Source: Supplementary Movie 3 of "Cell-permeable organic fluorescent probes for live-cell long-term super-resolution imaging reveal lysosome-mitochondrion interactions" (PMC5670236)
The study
The authors make dye-based probes for lysosomes, test the dye Atto 647N as a mitochondrial label, and use them together to film both organelles in living cultured U2OS cells (human osteosarcoma line) by structured illumination microscopy (SIM).

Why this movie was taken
It is one of several two-colour time-lapses of a small region of a live cell; no starvation or drug treatment to alter the organelles is stated for it. Green is Lysosome-565, a cell-penetrating peptide probe that binds cysteine cathepsins and marks lysosomes. Magenta is Atto 647N, marking mitochondria. The imaging medium contained the antifading agent Trolox. Single panel, 26 frames, 1 min apart; the printed clock runs from 00:00 to 25:00 (min:s). Each single-colour SIM frame took 270 ms to acquire, with a resolution of about 90 nm. Scale bar 1 µm.

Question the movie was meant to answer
How do individual lysosomes move and change position over time, and how does this relate to the mitochondria around them?

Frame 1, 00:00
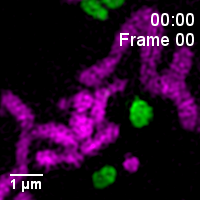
This small region of a living U2OS cell holds two organelle systems that share the same cytoplasm. Lysosomes are acidic, membrane-bound compartments where cathepsins break down proteins delivered by endocytosis and autophagy; Lysosome-565 binds these cysteine cathepsins, so its signal reports the protease-containing lumen. Mitochondria, labelled by Atto 647N, make ATP and continually remodel by fusion and fission. In mammalian cells generally, kinesin and dynein carry lysosomes along microtubules in runs broken by pauses, and lysosomes also form transient contacts with mitochondria that can mark fission sites. The movie asks how individual lysosomes change position relative to their mitochondrial neighbours, although one-minute sampling will miss short runs and brief touches.

At the start, the mitochondria are mostly tubular, some branched or overlapping, with a dense central tangle and one isolated fragment about 0.5 µm across, perhaps a fission product or a tubule seen end-on. Two well-resolved lysosomes, each roughly 0.7–0.8 µm, sit in gaps between mitochondria: one between the tangle and a neighbouring tubule, the other near the fragment. Two more lie close together at the region's edge. Faint probe signal on the tangle's margin may be a small lysosome touching or overlying a mitochondrion. A single frame cannot show whether any lysosome is moving or tethered.

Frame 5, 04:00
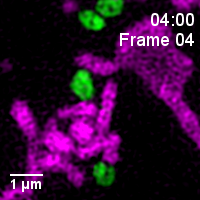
One lysosome crosses from open cytoplasm to a mitochondrion after minutes of local jostling. Beside the tangle, about 0.15–0.3 µm clear of any mitochondrion, it shifts 0.15–0.35 µm per minute until 03:00; its ragged outline at 02:00 probably reflects movement during SIM acquisition. By 04:00 it is gone, and one of similar size and brightness lies 1.9 µm away. If it is the same organelle, a microtubule motor probably carried it: at typical directed speeds near 0.6 µm/s (PMC3908945) the trip takes seconds, though one-minute sampling shows neither speed nor path. It now touches the upper tubule, just beyond the former junction of tubule and tangle. Whether it parted them, passed above or below, or followed a fission is unresolved.

The mitochondrial fragment touches the lower lysosome by 01:00–02:00, then docks or fuses with the tangle's arm by 04:00. That lysosome wanders outward, then moves 0.45 µm back in the last minute to the tangle's edge. A faint thread-like probe body, perhaps a small lysosome blurred by motion, leaves the upright tubule, crosses the gap and returns. Neighbouring branches become a broad sheet by 01:00, through flattening, fusion or close packing.

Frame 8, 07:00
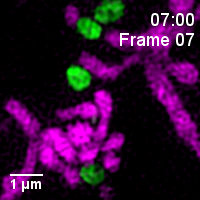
The lysosome that arrived by 04:00 slows against its mitochondrion. Its steps fall from about 0.15 µm per minute to 0.02 µm by 06:00–07:00, well below its 0.15–0.35 µm in open cytoplasm, and its stretched, irregular outline rounds up. It stays against the upper tubule's end as a gap opens from the tangle, which fits a tether or simple confinement. The lower lysosome creeps about 0.35 µm along the tangle's edge, mostly by 06:00, far slower than a sustained motor run. The edge pair stays together and moves inward with a small mitochondrion, suggesting linkage or shared cytoskeletal drag. The faint thread-like probe body, by contrast, remains mobile: it shifts 0.2–0.3 µm each minute, crossing the upright tubule and entering the slit beside the arm.

Meanwhile the mitochondrial sheet resolves into tubules, a thin bridge and a nearly detached lobe, so flattening or close packing was reversible. No labelled lysosome sits at that lobe's narrowing neck, so if it is dividing, these lysosomes are not visibly marking the site. The tangle's arm also separates into two bodies beside the lower lysosome; the earlier fragment may only have docked, or fused and divided again.

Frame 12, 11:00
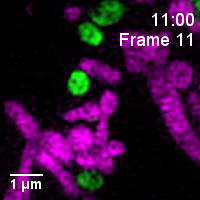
The upper tubule has probably divided. Its thin bridge to the neighbouring network breaks between 07:00 and 08:00, leaving a stub that merges into the network's broad end by 10:00–11:00, while the short mitochondrion stays separate. Fission, usually driven by Drp1, would explain this; a bridge tilting out of focus is less likely given three further minutes of separation. The bright lysosome sits at the opposite tip, over 1 µm from the break, and no labelled lysosome is seen there, although a contact shorter than a minute would be missed. It stays with that tip, moving only about 0.2 µm, which strengthens the case for a tether.

The nearly detached lobe settles back against the network, so no completed division shows. The edge pair keeps its spacing, but its small mitochondrion now lags behind, weakening the suggested linkage. The lower lysosome shifts about 0.3 µm at 08:00, then nearly stops at the tangle's edge.

The faint probe body is still the most mobile. It reaches the arm's end at 09:00, stands out from the arm's outer edge at 10:00 and is back over it at 11:00, moving about 0.5 µm each way. The adjacent upright tubule narrows below its bulbous tip.

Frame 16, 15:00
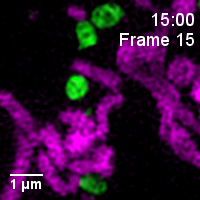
The smallest probe body now slows over its mitochondrion. After excursions of about 0.5 µm it moves only about 0.1 µm per minute over the arm from 11:00 to 14:00, and its thread-like form gives way to a compact patch or small ring, probably because less motion blurs the SIM image. A further 0.2 µm step leaves it clear at the arm's edge by 15:00, strengthening the case for a separate small lysosome. Trapping, tethering or crowding could each explain the slowing.

The mitochondria keep remodelling. The upright tubule does not divide at its neck: its bulb evens out by 13:00, then the tubule extends and bends until its tip meets, or nearly meets, the short upper mitochondrion at 15:00. That could precede fusion, but SIM outlines cannot show joined membranes. The tangle's arm settles onto its neighbour, and the side knob is drawn back in.

The bright lysosome moves only about 0.15 µm beside the upper mitochondrion's other tip. The lower one shifts about 0.3 µm at 14:00, then mostly returns.

The edge pair keeps its spacing. The small mitochondrion touches the smaller lysosome again by 14:00–15:00, so its lag was not a lasting separation. That lysosome becomes pointed at 15:00, perhaps a budding tubule or movement during acquisition.

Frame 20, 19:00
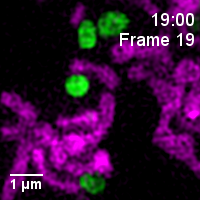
The short upper mitochondrion makes and loses contacts without a lasting fusion. Its meeting with the upright tubule ends by 16:00, so the fusion suggested earlier did not hold. At 17:00 a thin strand from the neighbouring network reaches the same end, near where it divided before, and is gone by 18:00. This could be a transient fusion or merely an overlapping tubule; outer-membrane outlines and matrix exchange are not shown. At 18:00 a faint bridge joins the mitochondrion to the upright tubule again, but it weakens by 19:00. By then the mitochondrion has bent into an arch around the bright lysosome, which barely moves, so this lysosome is not simply carried along by its neighbour.

The larger edge lysosome swings about 0.3 µm around the smaller one at nearly constant centre-to-centre distance, perhaps because a tether links them. The smaller one's point vanishes by 16:00, so it was no lasting tubule.

The tiny probe body rounds to about 0.2 µm and nearly stops, moving under 0.1 µm per minute at the arm's end while the arm thins and separates along much of its length. Attachment or confinement would fit. The lower lysosome also holds its place.

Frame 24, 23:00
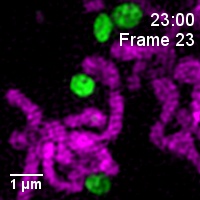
The short upper mitochondrion and the upright tubule renew their end-to-end contact. They are apart at 20:00, share a faint bridge at 21:00, show a notch at 22:00, and form one hook, still faint at the junction, by 23:00. Earlier contacts did not last, so this could be fusion or close docking; the stripes along the tubule are probably SIM reconstruction pattern, not resolved cristae. A thin strand from the neighbouring network extends beside the junction at 22:00, then shortens or leaves focus. No labelled lysosome sits at the junction.

The bright and lower lysosomes each shift about 0.15 µm in the same direction as much of the tangle, while the neighbouring network shows no matching shift, suggesting shared local cytoplasmic or cytoskeletal movement. The edge pair moves about 0.5 µm over four minutes, keeping its spacing, and its small mitochondrion moves with it, which revives the case for linkage or shared drag.

The tangle's arm runs into the upright tubule's side through 20:00–22:00, then stands clear of it by 23:00. The tiny probe body stays within the arm's end, moving under 0.1 µm per minute, so its slowing has lasted; this favours attachment or confinement.

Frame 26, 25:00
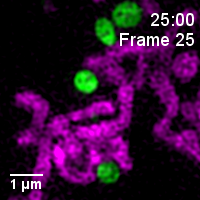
Most of the tangle shifts 0.3–0.4 µm toward the neighbouring network, its lower margin somewhat farther, and the lower lysosome keeps to its edge, travelling about 0.45 µm, mostly after 24:00. Shared cytoplasmic flow or cytoskeletal pull, perhaps with tethering, explains this better than independent motor transport. The bright lysosome moves only about 0.15 µm, so the coupling is local.

The tiny probe body stays nearly fixed while the arm slides past, leaving it at the arm's side and partly in the gap. It is therefore not firmly carried by the arm; any attachment is loose or shifting, or the crowded cytoplasm itself holds it.

The short mitochondrion and upright tubule remain continuous-looking for a third frame, and their junction brightens, strengthening the case for fusion without proving it. By 25:00 the short mitochondrion also meets the network's broad end, enclosing a small gap with the thin strand: contact, overlap or renewed fusion. The smaller edge lysosome tilts toward that end while its partner barely moves.

Across the movie, the bright lysosome and the tiny probe body both move much less once they settle among mitochondria than before. Mitochondria may therefore slow or trap lysosomes, although nothing here shows what holds them.

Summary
Lysosomes and mitochondria share a crowded cytoplasm here, and lysosomes move less once they lie among mitochondria. The bright one, reported by cathepsin-bound Lysosome-565, jostles 0.15–0.35 µm per minute in open cytoplasm until 03:00. By 04:00 an apparently identical lysosome lies 1.9 µm away against the upper tubule, probably after a microtubule motor run; it slows within three minutes and then moves a median 0.06 µm per minute to 25:00. A tiny probe body shifts about 0.3 µm per minute until 11:00, then about 0.06 µm at the tangle's arm. The lower lysosome joins the tangle's edge by 04:00 and shifts with it at 23:00–25:00. Two edge lysosomes drift and rotate as a pair without visibly merging.

Mitochondria remodel throughout. A sheet resolves into tubules by 07:00, and the upper tubule probably divides at 07:00–08:00. Its short product touches the upright tubule around 15:00 and 18:00, parts each time, and looks continuous with it from 23:00. Outlines alone cannot prove fusion or fission.

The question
The movie answers partly. It shows restless local movement, one apparent long displacement (03:00–04:00) whose path was not captured, and long-lasting slowing beside mitochondria.

Relations to mitochondria vary. The bright lysosome stays near one mitochondrion from 04:00 to 25:00, though that mitochondrion arches around it by 19:00 while it barely moves. The tiny body stays put as the arm slides past at 24:00–25:00. The lower lysosome follows the tangle at the end but still makes 0.2–0.3 µm excursions. The edge pair's small mitochondrial neighbour lags at 11:00, returns by 14:00–15:00, and shifts with it at 19:00–23:00. Tethering, trapping between tubules, shared cytoskeletal drag or loss of motor activity could explain this. The movie shows slowing and proximity, not membrane contact or cause.

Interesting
1. Two lysosomal bodies of very different size slow four- to five-fold among mitochondria, and one stays slow for about 18 minutes. Mitochondria–lysosome tethers in human neurons average about 88 s (PMC7985376), so repeated contacts or caging may matter more than one tether. In another cell filmed in this study, a lysosome between two tubules also moved less than half as far per minute as one just outside them. Confidence: moderate for slowing, low for cause. Test: second-scale volumetric tracking with labelled microtubules, ER and mitochondria, and release of Rab7-dependent tethers.

2. The edge lysosomes keep centres about 0.8 µm apart from 07:00 to 25:00 while rotating and drifting. Inter-lysosomal tethers in HeLa cells last about a minute on average (PMC9437119), so this association is unusually long, or is renewed between frames. Confidence: high for association, low for mechanism. Test: fast SIM with labelled microtubules, HOPS perturbation, and correlative electron microscopy.

3. The upper tubule breaks at 07:00–08:00 with no labelled lysosome at the site. In HeLa cells lysosomes marked 43 of 73 divisions (PMC8429648), so a division without one would not be unusual. Confidence: moderate for division, low for lysosome absence, since brief or unlabelled contacts could be missed. Test: image Drp1, LAMP1 and ER at second intervals, and photoactivate a matrix protein to test later fusion.

